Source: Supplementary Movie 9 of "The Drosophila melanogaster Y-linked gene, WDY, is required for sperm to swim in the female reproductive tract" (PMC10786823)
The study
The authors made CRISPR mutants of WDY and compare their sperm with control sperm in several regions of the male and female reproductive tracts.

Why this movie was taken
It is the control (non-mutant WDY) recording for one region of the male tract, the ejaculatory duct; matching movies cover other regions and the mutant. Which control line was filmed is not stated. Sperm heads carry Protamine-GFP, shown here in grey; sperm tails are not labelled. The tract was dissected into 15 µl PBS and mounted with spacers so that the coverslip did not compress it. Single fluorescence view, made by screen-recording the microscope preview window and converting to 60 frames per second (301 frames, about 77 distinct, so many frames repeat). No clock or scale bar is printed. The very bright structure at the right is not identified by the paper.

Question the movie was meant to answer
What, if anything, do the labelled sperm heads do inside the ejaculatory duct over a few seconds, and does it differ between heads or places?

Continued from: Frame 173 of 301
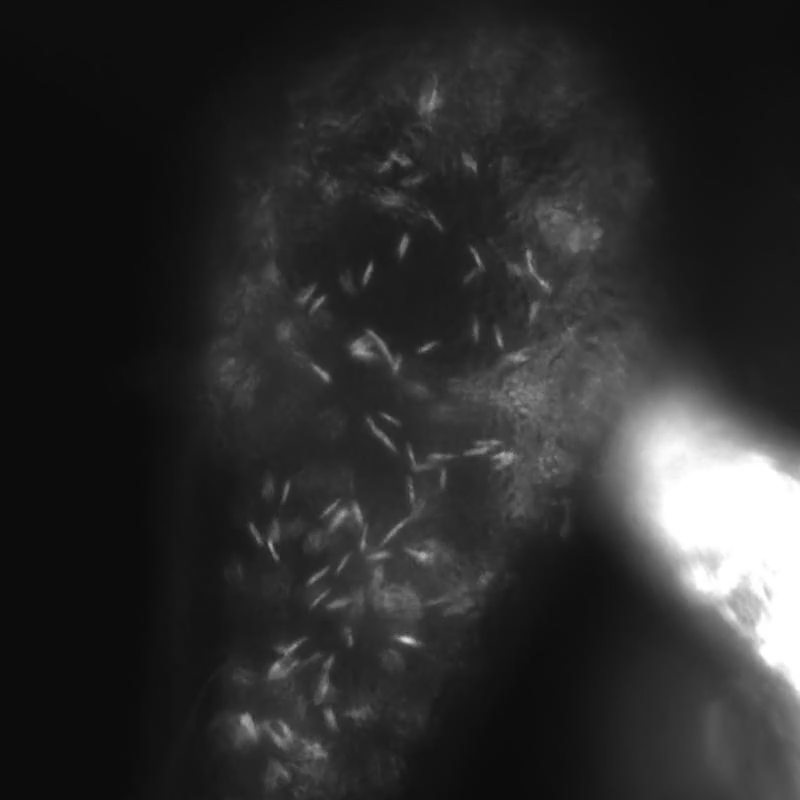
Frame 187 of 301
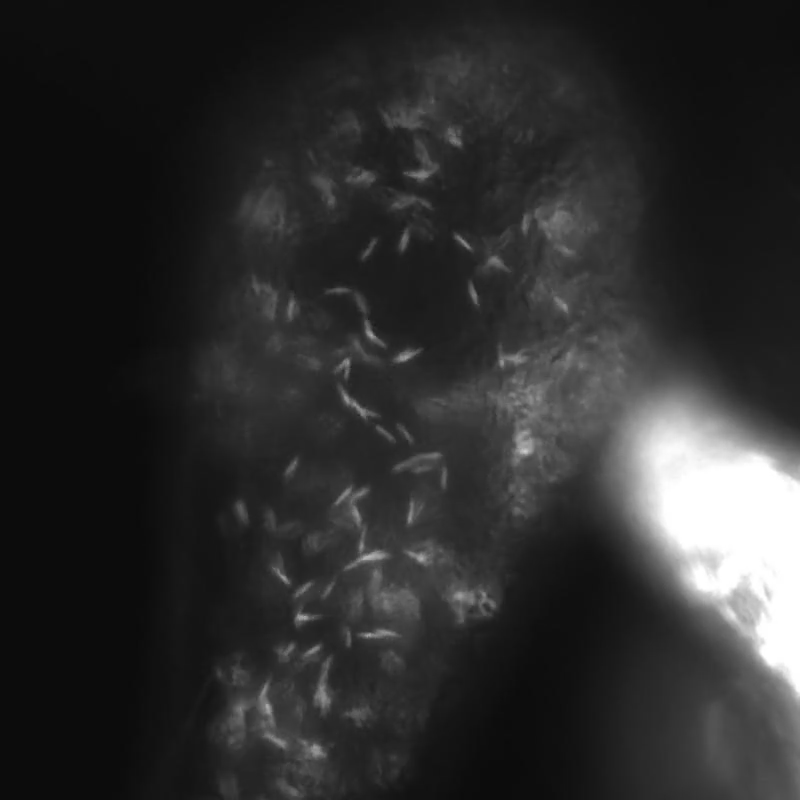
The sperm keep passing one another, and the upright pair beside the flank patch now parts: the climbing head continues up while the other edges down, until they are about two head lengths apart. The V above them opens too, one arm sliding inward and upward. Continued travel after contact favours passing over meeting and reversing, although the recording pauses and then skips slightly, so these matches are probable rather than certain.

Below the dark centre, a head sloping in from the far side descends to meet another that backs upward, linking into a curved file. Lower down, a sideways head leaves the flank and travels inward nearly two head lengths, until it lies alongside a slower one. These alignments probably mark places where tails briefly run together, because the heads reach them from opposite directions or at different speeds.

The upright head high in the lumen still barely moves. Near the lower flank, a blur sharpens into a patch with tiny ring-like detail; whether it is sperm or duct tissue is unclear.

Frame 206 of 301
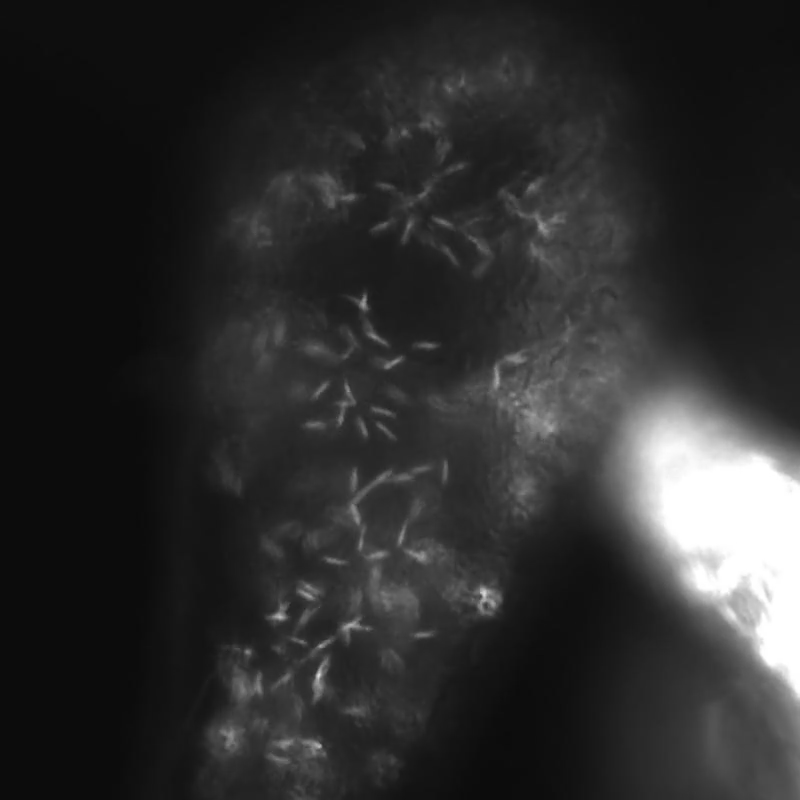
The sperm keep sliding past one another, and a sloping pair in the lower lumen shows it well. One head climbs inward while another leaves a sideways pair and descends to meet it; they overlap into one streak, then draw apart on the far sides of the contact. Continued steady travel favours passing again, though identical heads cannot rule out reversal. Meanwhile, the upright head beside them and the short upright file just below hardly move, so bulk flow remains a poor explanation.

Nearer the far edge, another head climbs about two lengths, swinging from steep to almost sideways as if following a curved tail. It joins a spray of heads left where the curved file breaks up. Lower down, a streak splits into two heads, one slipping outward, while others bunch and then string out into a sloping chain.

The ring-like patch stays fixed as a sideways head emerges beside it and moves inward. It could be duct tissue or a snagged group of sperm.

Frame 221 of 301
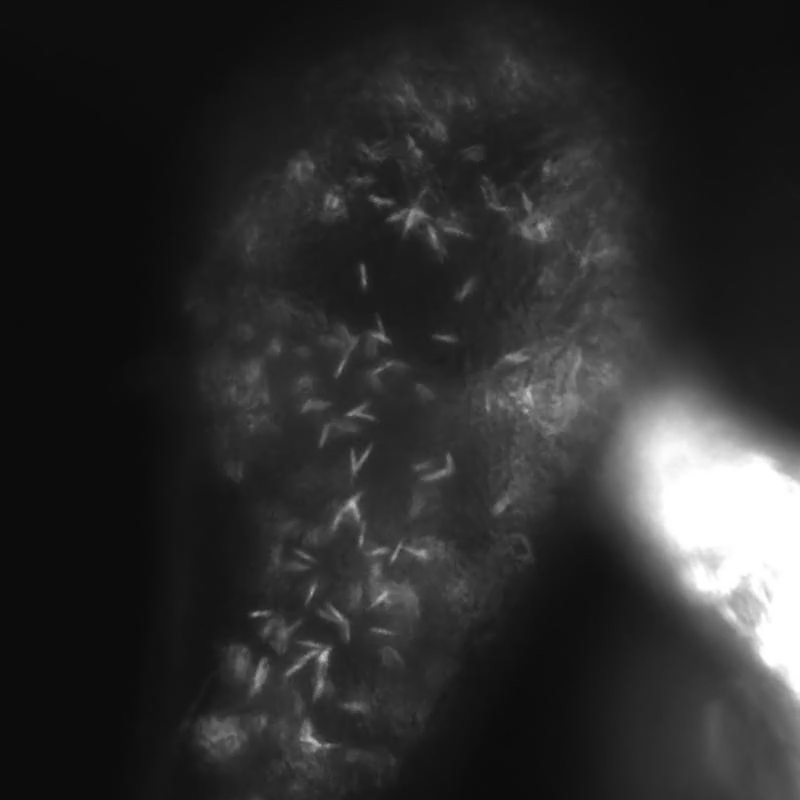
The sperm keep running on independent tracks, and three neighbours toward the flank side of the lower lumen show how different their speeds are. One sideways head slides outward almost two head lengths, passing a parallel head that barely moves, until it meets the foot of an upright head that also hardly shifts. Bulk flow could not easily carry one and leave the others, so probably only its own tail is driving it at this moment.

Nearer the middle of the lumen, a head leaves the star-like group and descends just over its length while an upright one climbs more slowly, closing into a V. Higher up, the dark gap gains two heads from opposite edges, one climbing and one descending, so it too is probably open to sperm.

The ring-like patch at the lower flank fades completely, so my suggestion of fixed duct tissue now looks less likely. A cluster of sperm dispersing or leaving focus fits better. As it goes, however, a fainter ring-like outline appears two to three head lengths higher along the flank, and flank textures also change, so a small wall or focus shift remains possible.

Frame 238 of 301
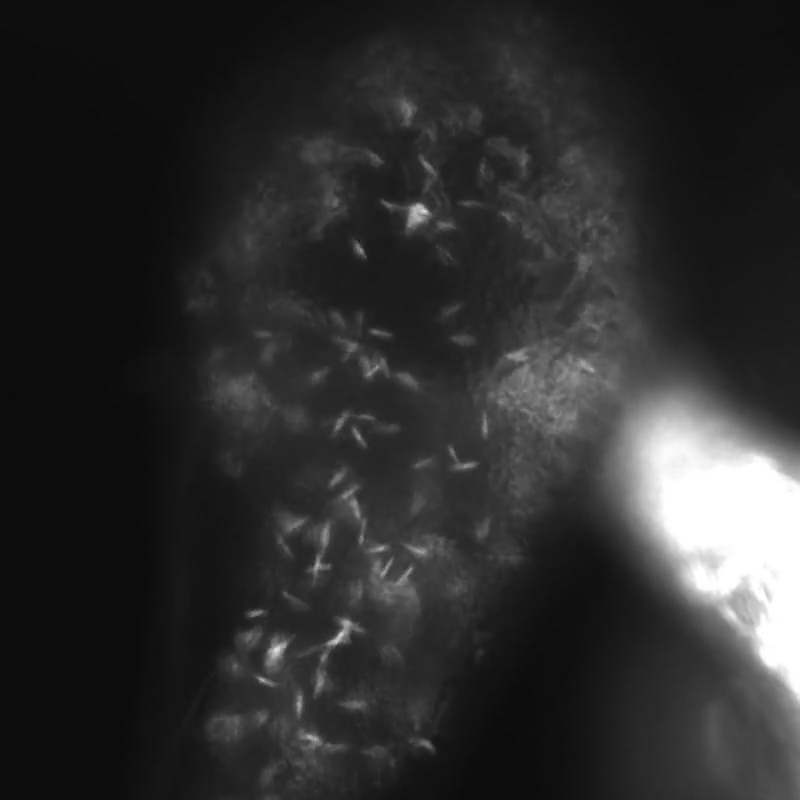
The sperm keep sliding past one another, and two contacts from the last note now play out. Toward the flank, the sideways head continues outward past the foot of the upright head by about its own length, while the upright and the slow parallel head nearly hold their places. Meeting a neighbour therefore did not stop it. In the lower lumen, the V narrows into one upright streak, then separates into a climbing head and a descending one. A third head beside them also descends, so each is probably following its own tail.

Just below, one arm of the inverted V slides down while the other stays. Higher up, the star condenses into a compact bright patch, probably overlapping heads.

The faint outline along the flank sharpens into ring-like detail and then vanishes, at a different spot from the patch that faded earlier. Such detail therefore comes and goes along the flank, so I was too quick to favour dispersing sperm. The lower flank's texture also changes abruptly while nearby luminal heads move smoothly, making a wall or focus shift a plausible alternative.

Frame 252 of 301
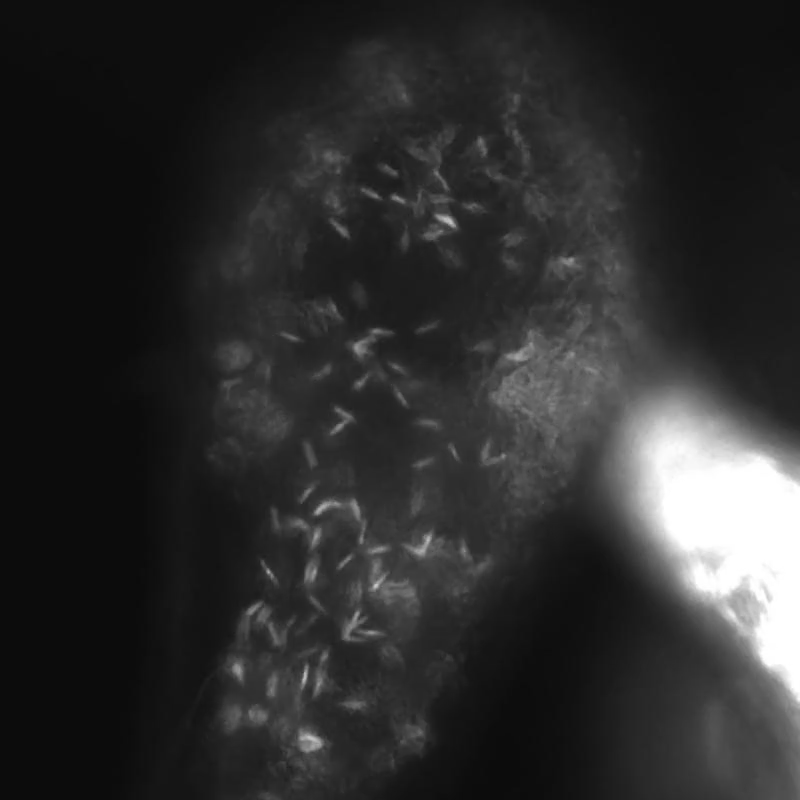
The sperm keep their own pace and direction through the tail mesh, and the contact beside the flank patch shows this again. The sideways head that passed the upright one continues outward by more than its length and reaches another head descending along the flank, closing into a new V. Its two slow neighbours, upright and parallel, have scarcely moved, so the passing head did not drag them along.

In the lower lumen, two parallel heads separate: one climbs almost two lengths to meet a sideways head, while the other slips down less than one. Above them, an arm of the inverted V backs down toward the far side, turning as it goes, as if following a curved tail. Motion seems quicker late on only because two images are shown in quick succession; the heads' steps stay about the same, so there is no shared speed-up.

High in the lumen, the compact bright patch gives way to several crisp heads, supporting overlap rather than a single bright body. Fine stripes now cross the pale patch near the lower flank that has kept its place from the start, possibly wall tissue or heads lying still.

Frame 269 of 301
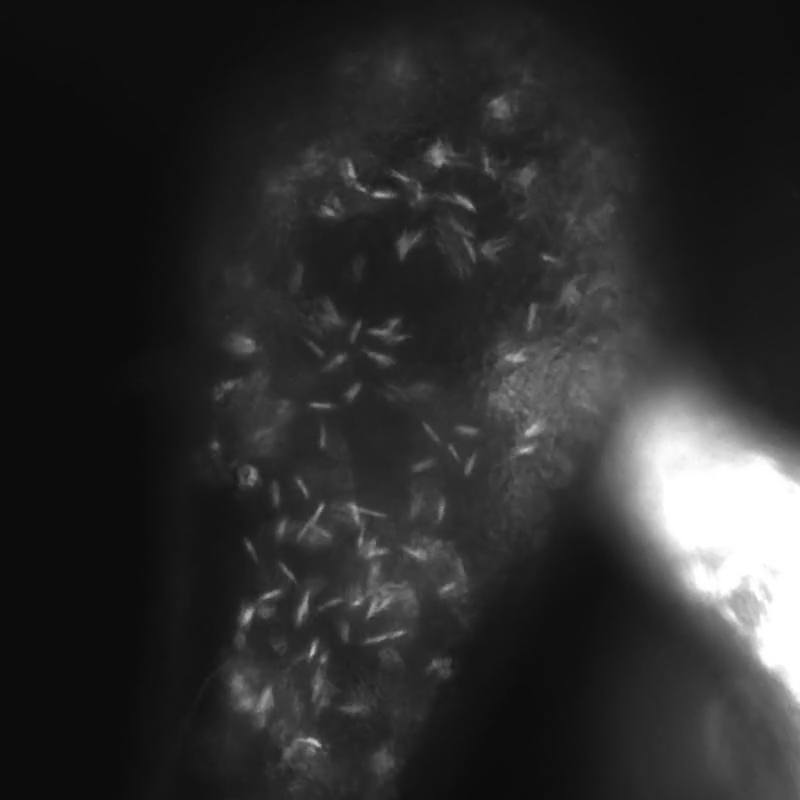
The sperm keep separating after contact. Beside the flank patch, the sideways head I have been following leaves its V and slides on outward into the patch, more than a head length farther. Its partner descends and drifts inward, closing an open V with the slow upright head. That head and its slow parallel neighbour still hardly move, while two heads just above them slide outward one and a half to two lengths. Such neighbours should share any fluid stream, so probably each tail's own beating and grip in the mesh set its head's speed.

Farther toward the far side, another V opens: one arm turns nearly sideways, the other swings upright, as if following diverging tails. Higher up, heads from opposite sides converge into a short-lived rosette.

In the crowded lower duct, the arch breaks into crossing heads. The striped patch keeps its place amid this traffic, which suits wall tissue or snagged heads. At the far edge, faint slivers give way to a compact ring-like spot, perhaps heads tilting end-on.

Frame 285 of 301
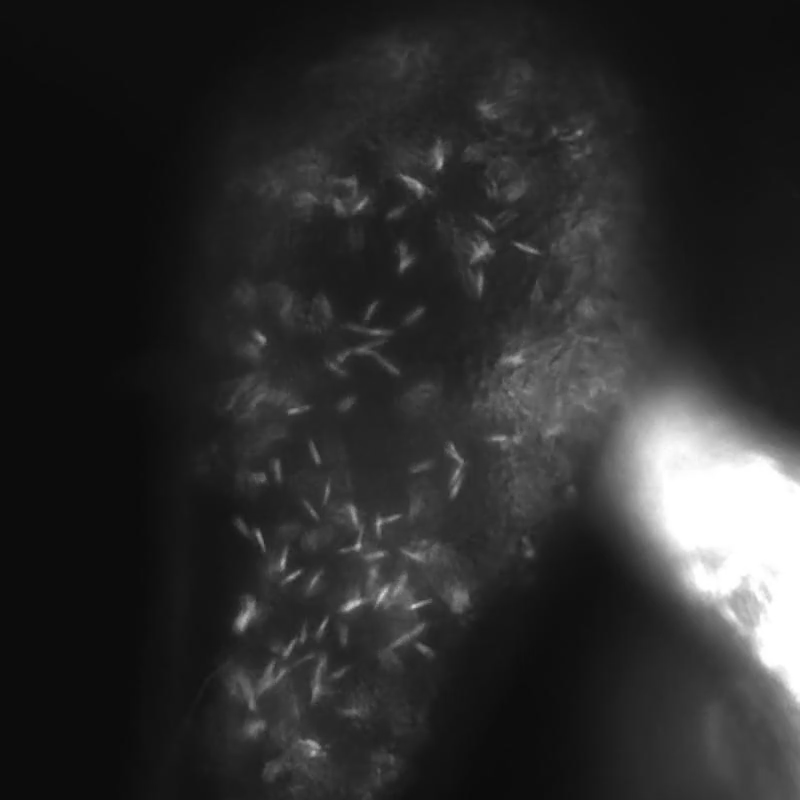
The sperm keep converging from opposite directions, and beside the flank patch the slow upright head again holds its place while three others move around it. Its V partner slips on down by about a head length while another head climbs from below by more than its length, until these two overlap in one streak. Just above, a sloping head descends onto the slow upright one and overlaps it, while the sideways head beside it slides out into the patch; the slow sideways neighbour still hardly shifts. Sluggishness thus persists in at least two sperm while active cells travel within a head length of them, so it probably reflects each cell's own beat or tail grip rather than this spot in the duct.

Higher up, the rosette loosens as one head climbs away and a fork splits. At both edges of the lower duct, compact spots resolve into slivers, one sliding inward, which strengthens the idea of tilting heads. Short, slanted heads climb across the striped patch by most of their length while the patch itself stays put, which favours wall tissue or other still material lying beneath moving sperm.

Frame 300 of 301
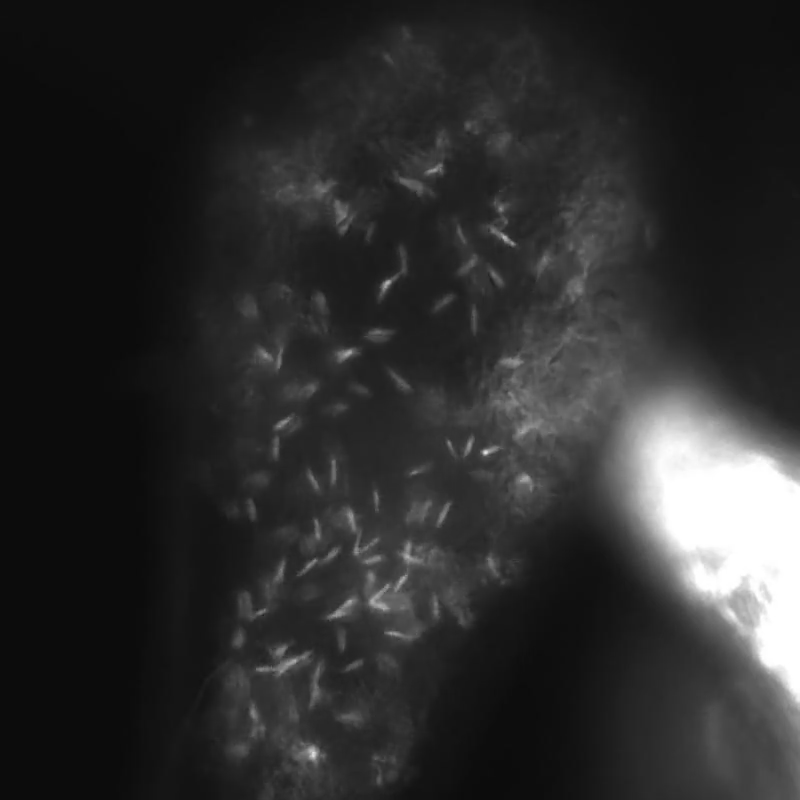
The sperm are still actively threading past one another as the recording ends. Beside the flank patch, the overlapping pair parts: one head descends more than its own length, while the other climbs through a brief cross and forms a V with the slow upright head. Their continued, even travel again favours passing over reversal, though identical heads leave some doubt. The sloping head probably slides on past the upright one and blurs toward the flank. The slow upright and sideways neighbours still barely move.

In the lower duct, several heads join into a long sloping chain, then separate again, probably where tails briefly ran together. In the centre, the crossed heads spread into separate slivers. Ring-like detail returns at the lower flank and gives way to slivers, so tilting heads could contribute, but a wall or focus shift remains possible.

Overall, these non-mutant sperm are motile within the duct, moving in opposed directions at variable speeds without obvious shared transport. Flagellar beating best explains this, though the tails remain unseen.

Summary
The ejaculatory duct carries sperm and gland fluid toward the ejaculatory bulb. Protamine-GFP shows only the sperm nuclei, so tail activity must be inferred. Times assume real-time playback; images refresh unevenly at about 15 per second, and one appears to be missing near 3.0 s.

Dozens of separate sperm filled the lumen at the start. By 0.2 s, neighbouring heads were sliding lengthwise in opposite directions, and motion continued to the end (5 s), typically at about three head lengths per second for moving heads. A circuit around the dark centre at 0.5 s soon proved temporary. By 1.3 s, two heads that had met there were parting, and they could be followed apart to 1.5 s; similar encounters followed at 2.0, 2.6 and 4.0 s. Heads often curved as they advanced, with little side-to-side swing, and rarely reversed. Chains, forks and stars formed and dissolved, probably where tails briefly aligned. Individually beating tails in a shared mesh best explain this: moving heads within about two head lengths of each other travelled in opposite directions nearly as often as distant ones, about a third of pairs, so neither duct contraction nor one common stream fits.

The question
The labelled heads move: most slide along their own long axis, some turn or tilt, and a few barely shift for long periods. They differ in speed and direction even between close neighbours (frames 15, 62, 124, 221–252). Place matters somewhat: roughly five in six heads that could be followed in the middle stretch were clearly travelling, against about half in the crowded lowest stretch, and this difference lasted throughout. Crowding and blur there make the lower figure less secure.

The movie clearly shows motility and differences between heads, but only partly answers the effect of place. Unlabelled tails, focus changes and uneven image timing prevent absolute speeds or beat frequencies, and the WDY mutant comparison needs its own movie.

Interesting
1. Heads glide along curved paths with little swing, and oppositely moving neighbours usually seem to pass. Each sperm may slide along its own tail's track, head-first or tail-first; in the female tract, Drosophila sperm nearly always travel tail-first (PMC3098850), but this has to be tested here. I am fairly confident of the gliding, less of its cause. Dual-colour imaging of heads and tails would show which end leads.

2. Slowness mostly stays with the individual. One upright head, followed from about 0.3 to 3.4 s, crept only four to five head lengths, less than half the typical pace, and nearly stopped for part of that time. The upright head beside the flank patch barely moved from frame 221 to the end while others slid past it. A weaker beat or a tangled tail could explain this; a few other heads did seem to change pace. My confidence is moderate, because identical heads limit tracking. Sparse tail labelling at high frame rate would separate a paused beat from a beating but trapped tail.

3. Sperm moved vigorously without visible shared transport, whereas packed heads in the paper's control seminal-vesicle movie rearrange far more slowly. Motility may therefore rise before transfer to the female, crowding may restrain stored sperm, or dissection and PBS may have triggered movement or pushed sperm into the duct. Motility is clear; its trigger is unknown. Imaging ducts in different media and at known mating stages, with tracer beads for flow, could test this.

